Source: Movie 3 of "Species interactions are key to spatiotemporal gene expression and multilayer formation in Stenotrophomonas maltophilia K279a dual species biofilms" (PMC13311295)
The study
The authors grow biofilms of the opportunistic pathogen S. maltophilia, alone or with Pseudomonas aeruginosa or Staphylococcus aureus, and image them live by lattice light sheet microscopy to ask when and where in the biofilm selected genes are expressed.

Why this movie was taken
It is part of the single-species antibiotic experiments. Clinical isolate SKK55 carries a plasmid (pBBR1MCS::bla2::sfGFP) in which the promoter of the β-lactamase gene bla2 drives sfGFP, so green reports bla2 promoter activity; there is no separate marker for all cells. Biofilms grew under static conditions in 10% LB at 37°C. Ampicillin (100 µg/ml) was added after 24 h and filming continued to 48 h; the label "+ Amp (100 µg/ml)" marks treatment. Three views of the biofilm: oblique 3D (upper left), side (lower left) and top (right). The printed clock is in hours; scale bar 40 µm in the top view.

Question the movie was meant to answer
How do the biofilm and its bla2 reporter signal behave over time and space before and after ampicillin is added?

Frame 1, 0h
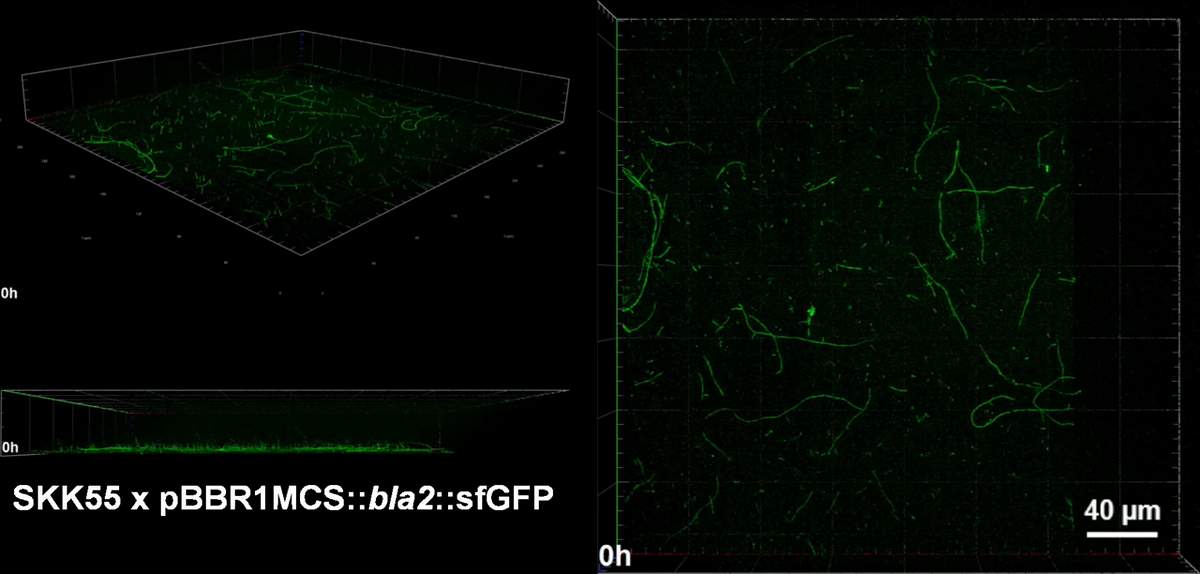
Stenotrophomonas maltophilia is settling on a surface to build a biofilm, in which rod-shaped cells attach, divide and embed themselves in a matrix they secrete. Its β-lactam resistance rests largely on two β-lactamases, L1 and L2; bla2 presumably encodes L2. In other work, β-lactams that disturb wall synthesis raise the level of wall fragments recycled into the cytoplasm, and these switch the regulator AmpR into an activator of the β-lactamase genes. Ampicillin at 24 h will test whether, and where in the biofilm, that response occurs.

For now the population is a sparse founding layer: the side view shows reporter-positive cells confined to the base, with only short projections above it. Most are scattered short rods, but some are thread-like, reaching tens of micrometres. These could be filaments that grew without completing septation or chains of unseparated cells; the frame cannot decide, but no ampicillin is present to have caused them.

The bla2 promoter is already active without drug, probably at a basal level helped by plasmid copy number. Since sfGFP is stable, some signal may be inherited from the preculture, and because cells with a silent promoter are invisible, the dark gaps need not be empty.

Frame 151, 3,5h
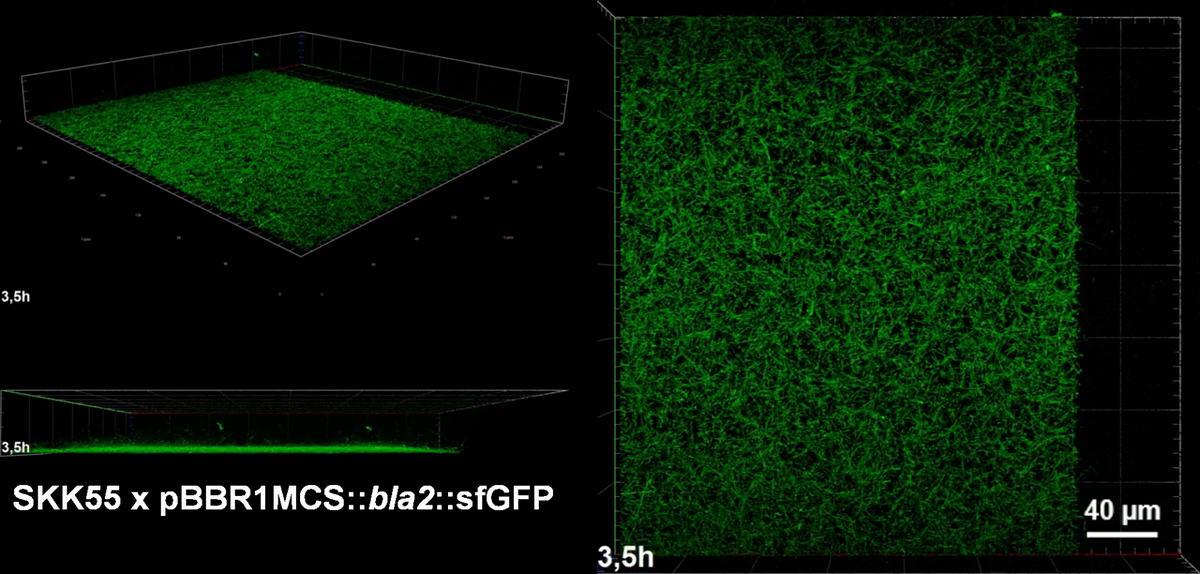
The founding population has become a continuous basal lawn, first by gaining long cells and then by filling the spaces between them with short rods. Within half an hour threads roughly triple their cover, too fast for division alone, so many probably sedimented from the still medium or drifted in; rising sfGFP may also have made dim ones visible. They tangle into a mesh by 1.5–2 h, but few keep their places from one half hour to the next, so most threads are not firmly anchored. A small bright clump does stay in place, showing firm attachment there.

From 2 to 3.5 h the visible units look shorter as the gaps fill. Some threads may be separating into rods: in other work, strain K279a grew under ampicillin as long chains in exponential phase and as rods or aggregates in stationary phase (PMC4667094). Yet crowding alone could hide surviving threads, and filament versus chain remains open here.

The side view stays a thin basal band, with only a few reporter-positive bodies above it, so expansion is mainly lateral. The bla2 promoter evidently stays active through this growth without ampicillin, since simple dilution of inherited sfGFP would have dimmed the cells; the stronger total signal mostly reflects more cells, not necessarily induction.

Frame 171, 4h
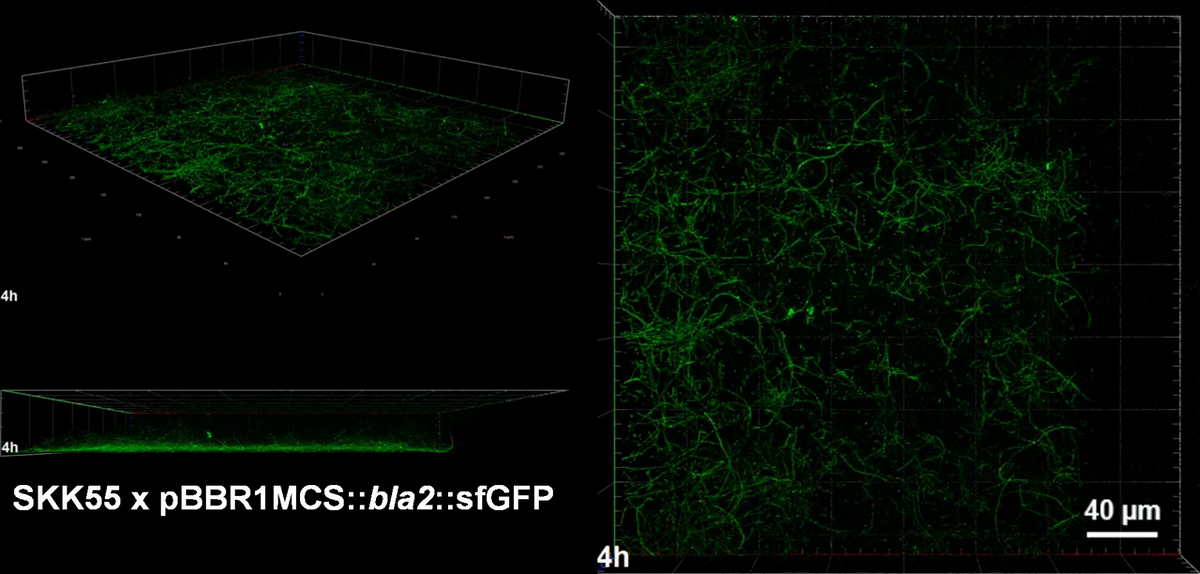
The basal lawn has lost most of its visible cells within half an hour, leaving an open network of long, curved threads, many tens of micrometres long, with short rods scattered between them. This is too fast for bla2 shutdown alone, since stable sfGFP fades mainly by dilution through growth. The small clump that attached at 0 h is still in its original place and not far below its earlier brightness, while the lawn's signal falls to about a third. The field has therefore not moved, and a general loss of illumination cannot explain the change.

Loosely held short cells may have detached, exposing threads held by entanglement or matrix, but no cells are seen leaving. The side view has a thinner, dimmer base with fine projections still rising from it, and the lower edge of the base sits slightly higher. A focus shift of about a micrometre could therefore have put the lowest cells out of view and left the overlying threads, so detachment is probable rather than shown.

The threads cannot have grown from short rods in this time, so they were probably hidden in the crowd or arrived from elsewhere. Without an all-cell marker, dark gaps may still hold dim cells. No ampicillin is present, so this is not a drug response.

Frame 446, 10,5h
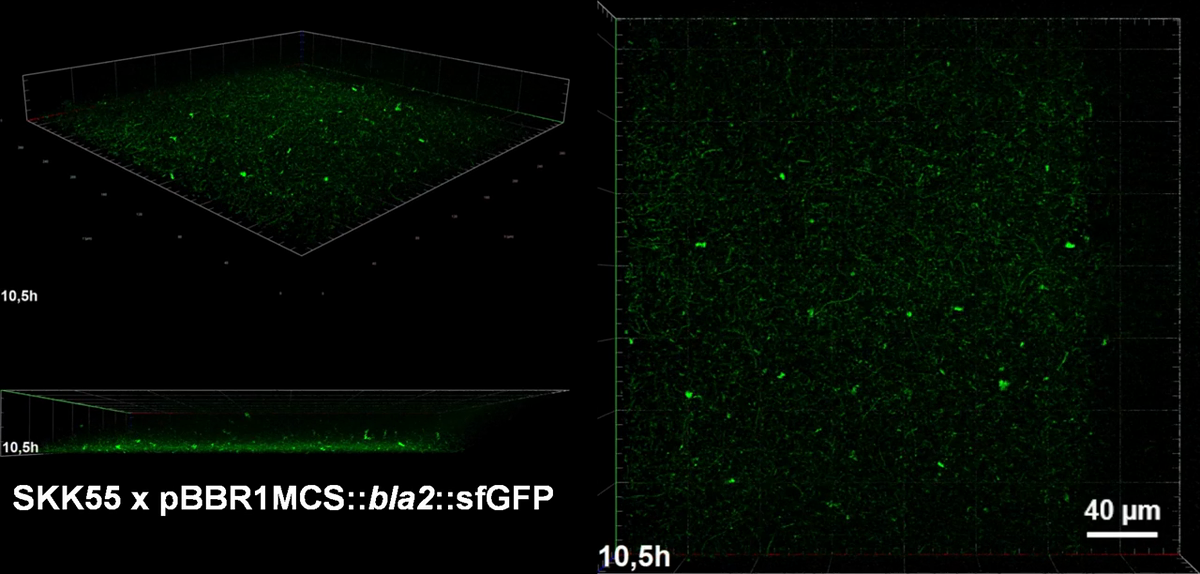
The biofilm is rebuilding as a lawn of short rods after losing most of its threaded network. Threads disappear fastest between 4 and 5 h, with no matching gain in short rods, so simple fragmentation in place does not explain it; detachment or dimming is more likely. Some survivors keep their positions while fading through 6–8 h, and a small clump stays put throughout, so this later loss is not a field shift.

From 6 h, short rods fill the gaps, and by 10.5 h they form a dense carpet with few long forms. Division over several generations probably drives this, helped by settling cells. The side view shows a somewhat deeper, more diffuse basal layer.

Individual rods look dimmer than the earlier threads, consistent with low basal bla2 activity and dilution of stable sfGFP, though bleaching could contribute. Most of the scattered bright bodies change position between times, suggesting transient aggregates or a few strongly expressing cells rather than fixed induction sites.

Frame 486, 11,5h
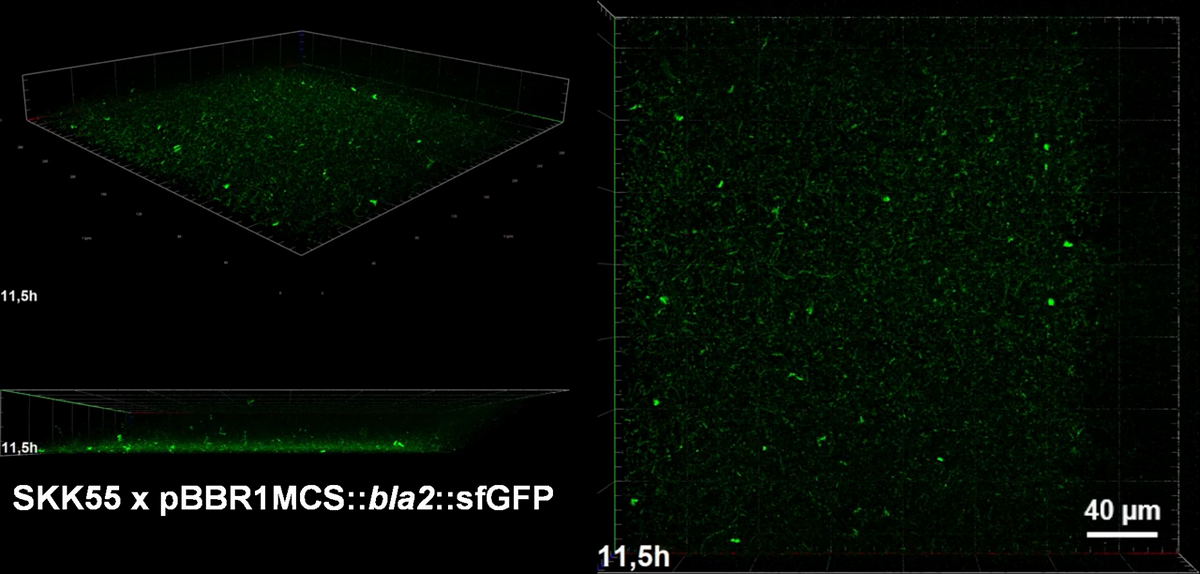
The biofilm is holding as a carpet of short rods while its loosely attached members turn over. The rods look slightly finer and more evenly packed, but there is no clear jump in cover or depth, and the side view stays a basal band with a few bright bodies above it. Growth has therefore probably slowed, or division is being offset by cells leaving or by sfGFP dilution; reporter signal alone cannot separate these.

One small clump in the lawn and another near its edge stay in place throughout, so the field has not shifted and the cells there are firmly held. The long thread attached to the first clump persists to 11 h but is gone by 11.5 h, when another curved thread is visible nearby, so threads remain a transient minority. Most other bright bodies are replaced between half-hourly time points, too quickly for stable sfGFP to fade in place, which favours moving aggregates or cells over local bla2 switching. Overall reporter output stays low, as expected without ampicillin.

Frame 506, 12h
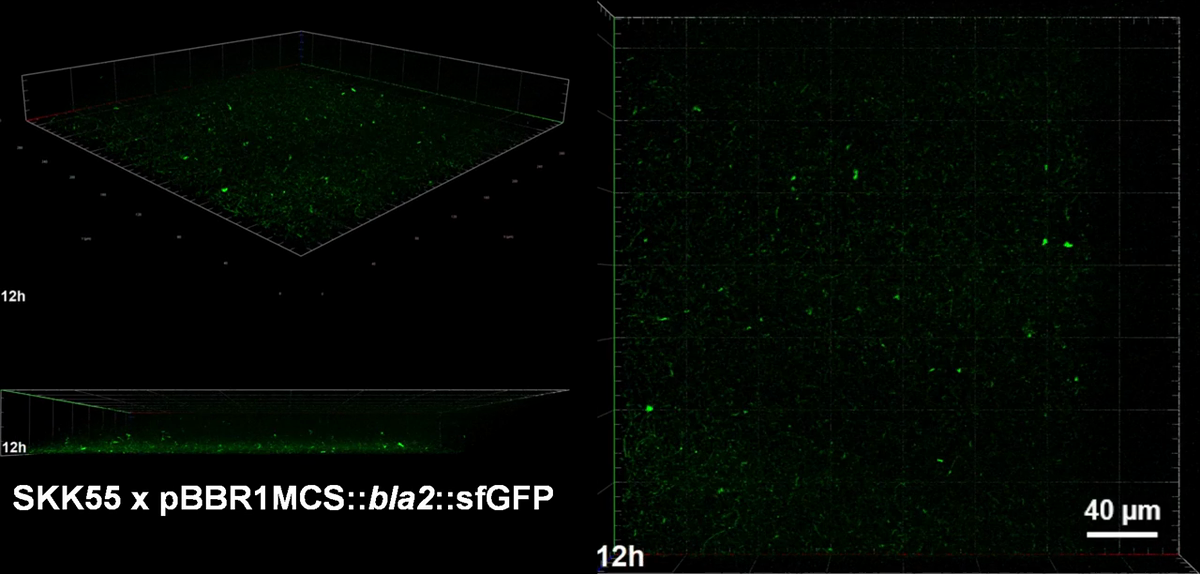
The biofilm loses much of its visible bla2 reporter signal within half an hour: it falls to about half across the centre and far side, while one corner of the lawn keeps almost all of it. The side view still has its basal band, but dimmer and with less haze above it, so the population is not simply lifting off as a sheet.

Most of the loss is dimming in place. Individual rods are about 40% dimmer, and the firmly held clump in the lawn dims by a similar fraction, whereas only about a quarter fewer rods can be detected. Cells leaving the surface would not dim a clump that stays, and promoter shutdown with growth dilution should not dim stable sfGFP this fast. A change in focus or uneven illumination therefore explains the pattern best, although some loosely held rods may also have dispersed.

The very bright clump at the lawn edge keeps its place and shrinks only a little in bright area. Other bright bodies are again replaced, including a new one beside the edge clump, supporting continued turnover of aggregates. Ampicillin is still absent, so this is neither killing nor a drug response.

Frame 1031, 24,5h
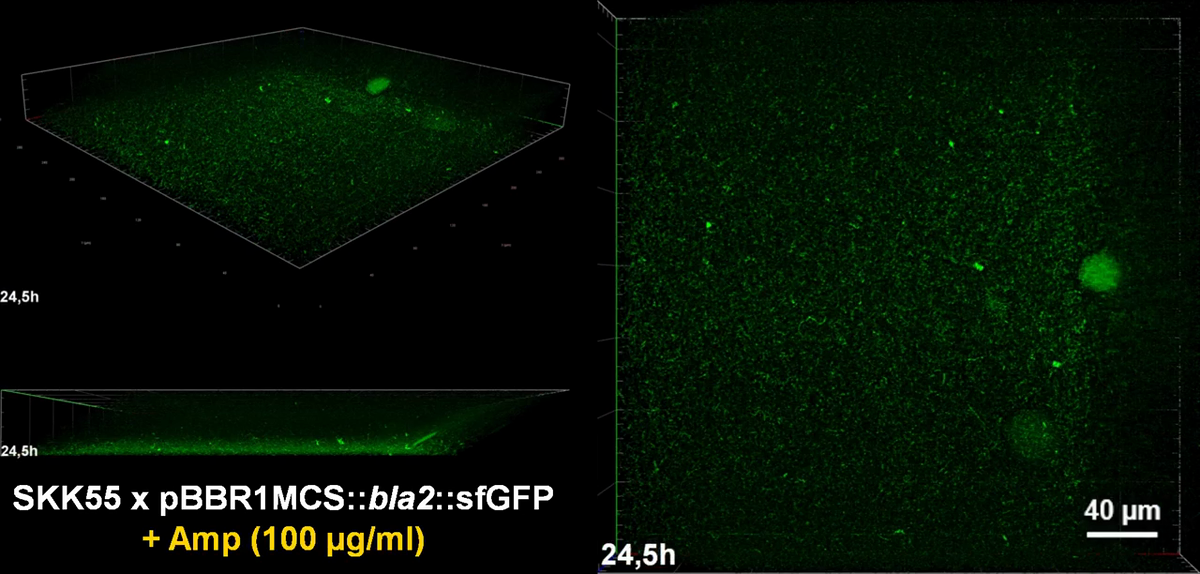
The biofilm brightens in two stages: a slow climb without drug, then a step when ampicillin is added. From 12 to 23.5 h the lawn's reporter signal rises by about 60%, mainly because more rods become visible while each stays dim, so slow growth or settling probably continues and the promoter remains near its basal output. The edge clump holds its place throughout this climb.

Between 23.5 and 24.5 h the signal rises by about another 60%, and single rods return to roughly the brightness they had at 11.5 h. Half an hour of AmpR-driven induction could contribute, but the step is probably mostly due to handling. The first recording after ampicillin, at 24 h, shows a differently positioned volume with a sparser layer of rods, and at 24.5 h the medium above the biofilm is brighter too. The edge clump is no longer seen, so the field may have moved and individual cells cannot be followed across drug addition.

The rods show no general filamentation or clearing, so wall damage is not yet evident, as expected if L1 and L2 hydrolyse ampicillin.

Two rounded, diffuse bodies, each a little over 20 µm across, lie at and near the lawn edge, and similar bodies are present in the 24 h volume. They could be aggregates, or other material disturbed or brought in when the drug was added; the slanted streak in the side view suggests that at least one is smeared along the tilted light sheet.

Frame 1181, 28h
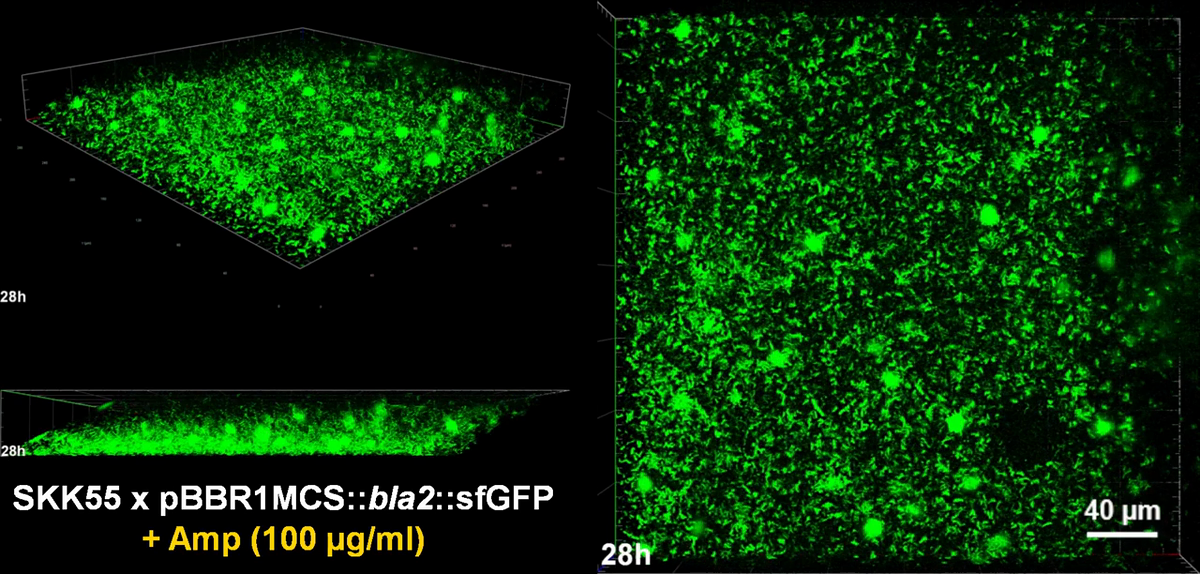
The biofilm switches to strong bla2 reporter output about 2.5 h after ampicillin. The lawn stays dim, and even fades slightly, until 26 h, so no sustained rise precedes this. At 26.5 h, discrete clusters of bright rods appear, mostly above a still-dim base, so a simple gain change cannot explain the onset. By 27 h bright rods are scattered across the field, from the base to high in the imaged volume, and are densest around the first clusters; by 27.5–28 h they are denser everywhere, with many compact aggregates.

AmpR-driven induction probably explains much of this: disturbed wall recycling activates the promoter and sfGFP accumulates. Bright cover rises from about 1% to 4%, 9% and 17% in successive half hours, too fast for division of the first bright cells alone, so other cells must be switching on or arriving. The first clusters may be the cells most exposed to drug in the medium, but they could also be induced aggregates settling onto the lawn and shedding cells around them, and this would deepen the layer too.

The rods look thicker, possibly from swelling but also from saturated signal. Neither widespread lysis nor long filaments are evident, consistent with β-lactamase-based resistance. A reporter-poor gap remains where one diffuse body faded in place between 24.5 and 26 h, perhaps an object excluding or shading cells.

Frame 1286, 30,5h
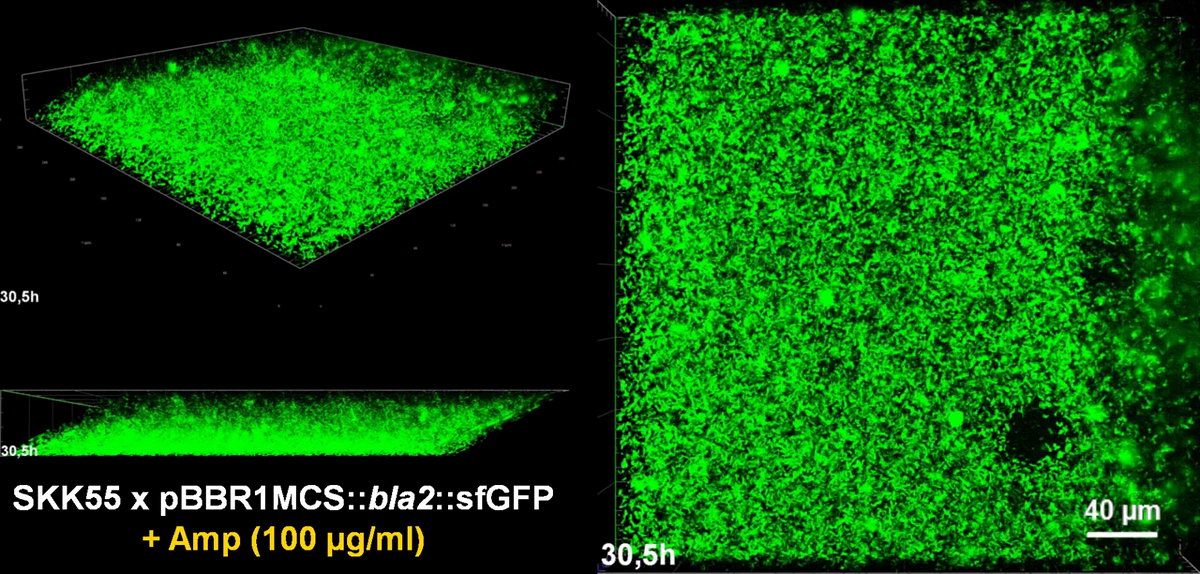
The biofilm carries the bla2 response from scattered bright rods to most of the lawn. Reporter cover rises from about half to nine-tenths, fastest between 28 and 29 h and then by less each half hour, while the side view becomes a continuous, intense base under a deeper haze of reporter-positive cells. Induction is therefore not confined to the medium-facing surface, so ampicillin or its wall-damage signal probably reaches the base. Dim cells crossing the detection threshold, division and settling could all add to the cover. In liquid K279a cultures under ampicillin only about 4% of cells had an active L2 promoter (PMC4667094); here the response looks far broader, although silent cells would be invisible.

Discrete aggregates become rarer after 28.5 h, in the side view too. They may have dispersed, merged or left, although saturated surroundings hide some. A clump beside the gap stays attached throughout.

The rods remain short and densely packed, without general filamentation or clearing, which supports resistance and makes marked swelling less likely. The gap persists with a sharper rim, but a few bright rods lie inside it at 30 h, so it is not completely closed to cells. A second gap becomes evident at the lawn edge, close to where the other diffuse body faded, so both bodies probably excluded or shaded the cells beneath them. Any promoter shutdown as β-lactamase removes drug would still be masked by stable sfGFP.

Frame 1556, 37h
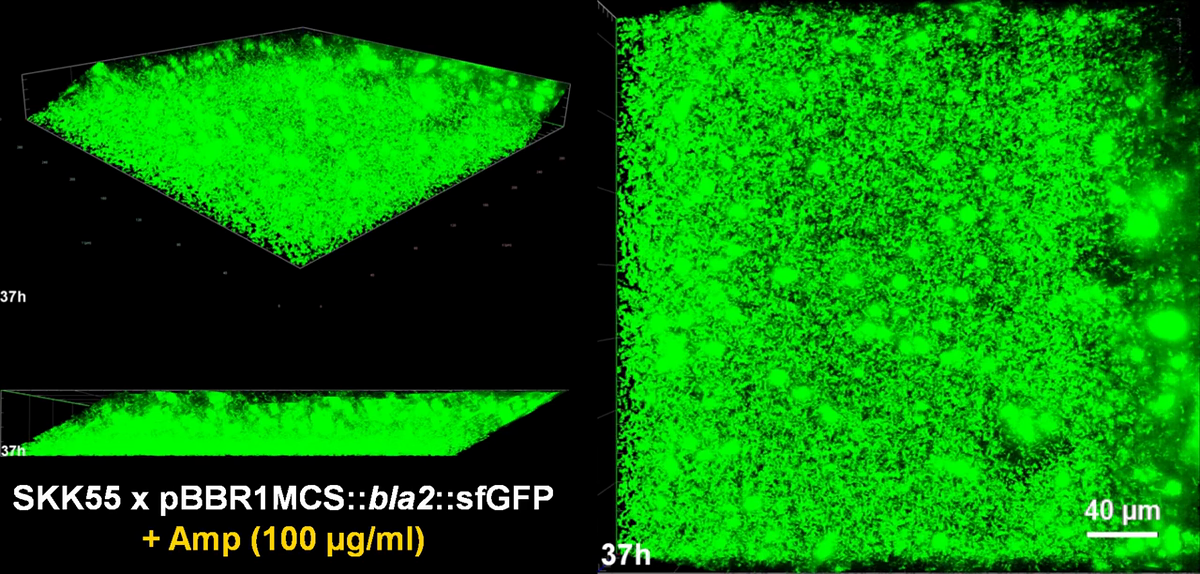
The biofilm completes its lawn and then builds reporter-rich aggregates on top, so material is still accumulating 13 h into ampicillin. Rod cover and signal peak at about 33.5 h. Rounded aggregates then multiply, mostly in the upper layer, and the side view's diffuse haze becomes a bumpy canopy over a thicker bright base. Reporter signal reaches the top of the imaged volume by about 32 h, so any further growth in height would not be seen.

A body about 20 µm across appears near the lawn edge between 33.5 and 34.5 h, too fast for division alone. Coalescence or settling of induced cells probably formed it; it then stays in place to 37 h, so it is attached. Such aggregates could slow drug entry and concentrate β-lactamase, but the frames test neither.

Rods narrow the gap near the edge by 34.5 h, and diffuse masses gather over it from 35 h and merge into one aggregate by 36 h, so no object keeps cells out permanently. The second gap at the edge also fills in part. From 34 h the central lawn itself opens steadily while the aggregates grow: dark space rises from about 1% of its area to 7% at 37 h. Rods may be moving into aggregates, or shading by the canopy, dispersal or falling bla2 output may contribute; without filaments or broad clearing, lysis is not indicated.

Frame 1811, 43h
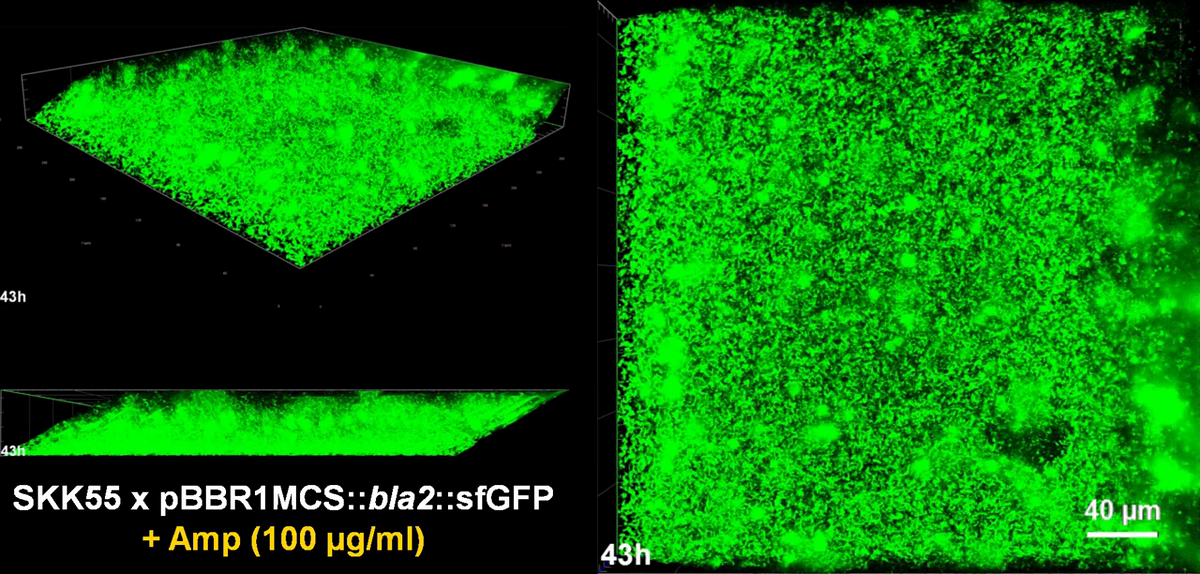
The biofilm has passed its peak of building aggregates. From about 39 h the compact aggregates over the central lawn become smaller and less distinct, covering about a third less area by 43 h although their number hardly changes, and the side view's bumpy canopy turns into a more diffuse haze above a base that stays bright. Several shrink or blur in place, including one near the lawn edge, suggesting that they loosen and shed cells. Others consolidate into larger masses along the lawn margins by 41–43 h, so reporter-rich material is probably also redistributed. The slanted streaks at one end of the side view follow the tilt of the imaging planes, so they do not show movement.

The central lawn opens further, its dark space more than doubling to about 16%. Because the aggregates above it are thinning, shading now explains this less well than dispersal or falling bla2 output as β-lactamase removes drug or nutrients run low. Stable sfGFP would make any shutdown appear late.

The gap reopens and persists beside its fading aggregate, so its earlier narrowing was temporary. Rods remain short and abundant 19 h into treatment, still consistent with resistance.

